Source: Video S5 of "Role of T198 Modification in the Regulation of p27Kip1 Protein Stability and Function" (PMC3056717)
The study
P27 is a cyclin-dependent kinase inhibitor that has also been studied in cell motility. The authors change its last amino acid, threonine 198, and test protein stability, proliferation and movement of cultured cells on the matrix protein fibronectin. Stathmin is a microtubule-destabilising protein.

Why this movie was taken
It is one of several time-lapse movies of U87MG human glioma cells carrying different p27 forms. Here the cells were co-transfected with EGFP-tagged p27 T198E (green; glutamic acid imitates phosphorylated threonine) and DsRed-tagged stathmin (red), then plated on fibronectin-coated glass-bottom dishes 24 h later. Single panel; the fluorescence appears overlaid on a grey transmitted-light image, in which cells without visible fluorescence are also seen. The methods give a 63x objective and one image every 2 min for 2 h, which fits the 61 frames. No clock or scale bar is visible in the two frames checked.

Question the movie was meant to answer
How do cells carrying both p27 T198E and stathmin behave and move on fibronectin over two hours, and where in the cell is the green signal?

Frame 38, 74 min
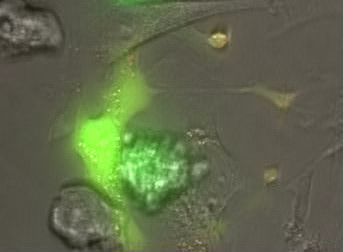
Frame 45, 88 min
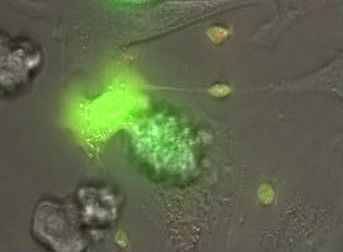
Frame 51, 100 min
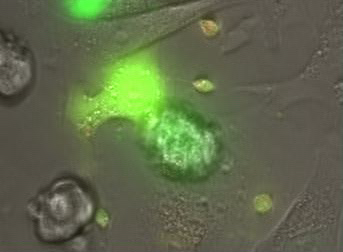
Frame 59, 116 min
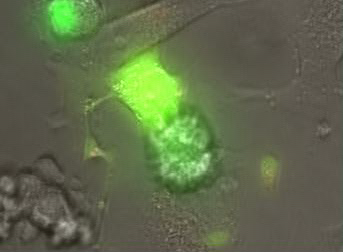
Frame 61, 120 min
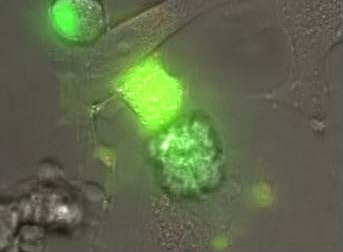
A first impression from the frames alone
A shed cytoplasmic body becomes a streak associated with an unlabelled cell and loses EGFP relative to DsRed. Seen: the old lobe tip rounds up by 72 min and stays compact until about 100 min. At 102 min a DsRed-rich streak lies on or in the upper spread cell, and a dim trace persists to the end. Established: DsRed generally resists acid better than EGFP. Inference: the spread cell may capture or engulf the fragment, transferring p27 and stathmin, or the fragment may rupture and lose soluble EGFP-p27 while granular DsRed remains. The change within one or two frames favours rupture or smearing over gradual acidification.

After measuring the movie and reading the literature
Shed cell fragment empties while touching a neighbour
In one case, a piece of cytoplasm left behind by a crawling tumour cell stayed intact for about half an hour and then, within two minutes of touching a neighbouring cell, lost its round shape and most of its green protein, leaving red grains on or in that cell; a second piece also lost much of its signal without touching that neighbour.

What cannot be tested comes first: this is one contact event without z information, a membrane marker or a labelled recipient, so rupture, fusion and uptake cannot be separated directly.

As the double-labelled cell withdraws its upper lobe, the tip is drawn to a knob on a strand and rounds up by 72 min. Orange-red grains are already visible in it. For 28 min it is stable: EGFP 8.8k-11.0k, DsRed 10.3k-12.4k, ratio 0.77-0.91 after background subtraction.

At 100 min it touches the edge of the upper spread cell. Two minutes later the round profile is gone, EGFP is down 72%, DsRed down 39%, and a granular red streak lies within that cell's outline. By 106 min EGFP is about 5% and DsRed about 40% of the former value. About a third of the DsRed persists to 120 min, displaced about 36 px, although recipient granules may contribute to that late trace. The step is about 16 SD of pre-contact recipient background. The observation is confirmed, with a correction: both channels fall, EGFP more.

Three shed bodies were tracked. Body 3 lost nothing over frames 52-61, even when its transmitted-light contrast faded, by flattening or defocus. Body 2 is the awkward case: without touching the spread cell it lost 58% of EGFP and 40% of DsRed in one step, then disappeared beside the donor. Loss of this kind therefore does not require the neighbour, and one event cannot show that the neighbour caused it. Body 2 may have ruptured or drained back into the donor.

My inference is two pools: a soluble one that escaped when body 1 opened, and a particulate red one that stayed. The red grains may be aggregates, lysosomes or autofluorescence. Rupture is about 50%, fusion 20%. Acid quenching is a poor fit because DsRed falls at once. No EGFP rise was found in the recipient, but the expected rise is smaller than the glare drift. A wider window shows EGFP reading higher again at 110 min (7.3k), probably donor glare, which is not proved.

None of five other movies shows a shed body meeting a cell. The paper uses S5 for speed only. Shedding by retraction on a membrane tube matches blebbisomes, and rupture or engulfment are known fates of migrasomes. What remains new is one timed example. Fast confocal imaging with soluble and membrane tags in the donor and a labelled recipient would decide.

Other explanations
1. Fusion with the neighbour, cytosol diluted into it (about 20%). For: timing at contact, profile lost at once, grains move within the outline. Against: body 2 shows comparable loss without that contact; no EGFP rise in the recipient strip (14.5 to 12.0 G units). The expected rise, at most about 1.6 units per pixel on my estimate, is below the glare drift, so the test is not decisive.
2. Uptake with acid quenching (about 5%). Against: DsRed falls 39% in the same step, no round vacuole, very fast.
3. Intact body re-spreads under or over the cell (about 10%). Against: its own spread state had G/R 0.57-1.11, against 0.04-0.48 afterwards. Body 3 lost transmitted-light contrast at 116-120 min yet kept EGFP 13.8k-14.8k, but it may have been out of focus rather than flat, so it is a weaker control for flattening than for focus. For: frame 31 gave EGFP of only 2,943.
4. Display change or bleaching (under 5%). Against: body 2 in frames 52-53 and body 3 in frames 52-54 keep their ratios.
5. Detachment of part of the body, or recipient granules mistaken for the late trace (about 10%). The streak itself appears only when the body arrives; the dim trace in frames 57-61 could include recipient granules.

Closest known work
Nearest: PMC11906356 (opened by passages), blebbisomes, averaging 10 um, left by one retraction event and joined by a membrane nanotube until it is severed. Same: route of shedding. Different: active blebbing is not shown here, and the passages read do not describe emptying on a neighbour.
PMC11473597 (opened by passages) and PMC9023195 (opened by passages): detached migrasomes rupture and release contents or are engulfed, transferring material. Same: both candidate fates. Different: migrasomes are 0.5-3 um, on retraction fibres.
PMC11581207 (abstract only): membrane breakdown of a polar body inside a phagolysosome, after engulfment, which is not seen here.
Left as new: one timed two-colour record of a rounded lobe tip losing EGFP faster than DsRed while meeting a neighbour. Nine searches found no closer case, in open titles and abstracts only.

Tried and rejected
Slow acidification: flat ratio before contact, DsRed drop in the same step. EGFP in the recipient: no rise, insensitive test. Streak moving with recipient texture: correlations mostly 0.4-0.75, too weak, so inside versus on top stays open. First tracking of bodies 2 and 3 used wrong start positions and was discarded; body 3 was also lost at frames 53 and 58-61 in a check and was re-found in a check, where its identity across jumps of about 40 px is assumed. My earlier statement that EGFP loss was specific to the body meeting the neighbour is withdrawn because of body 2.

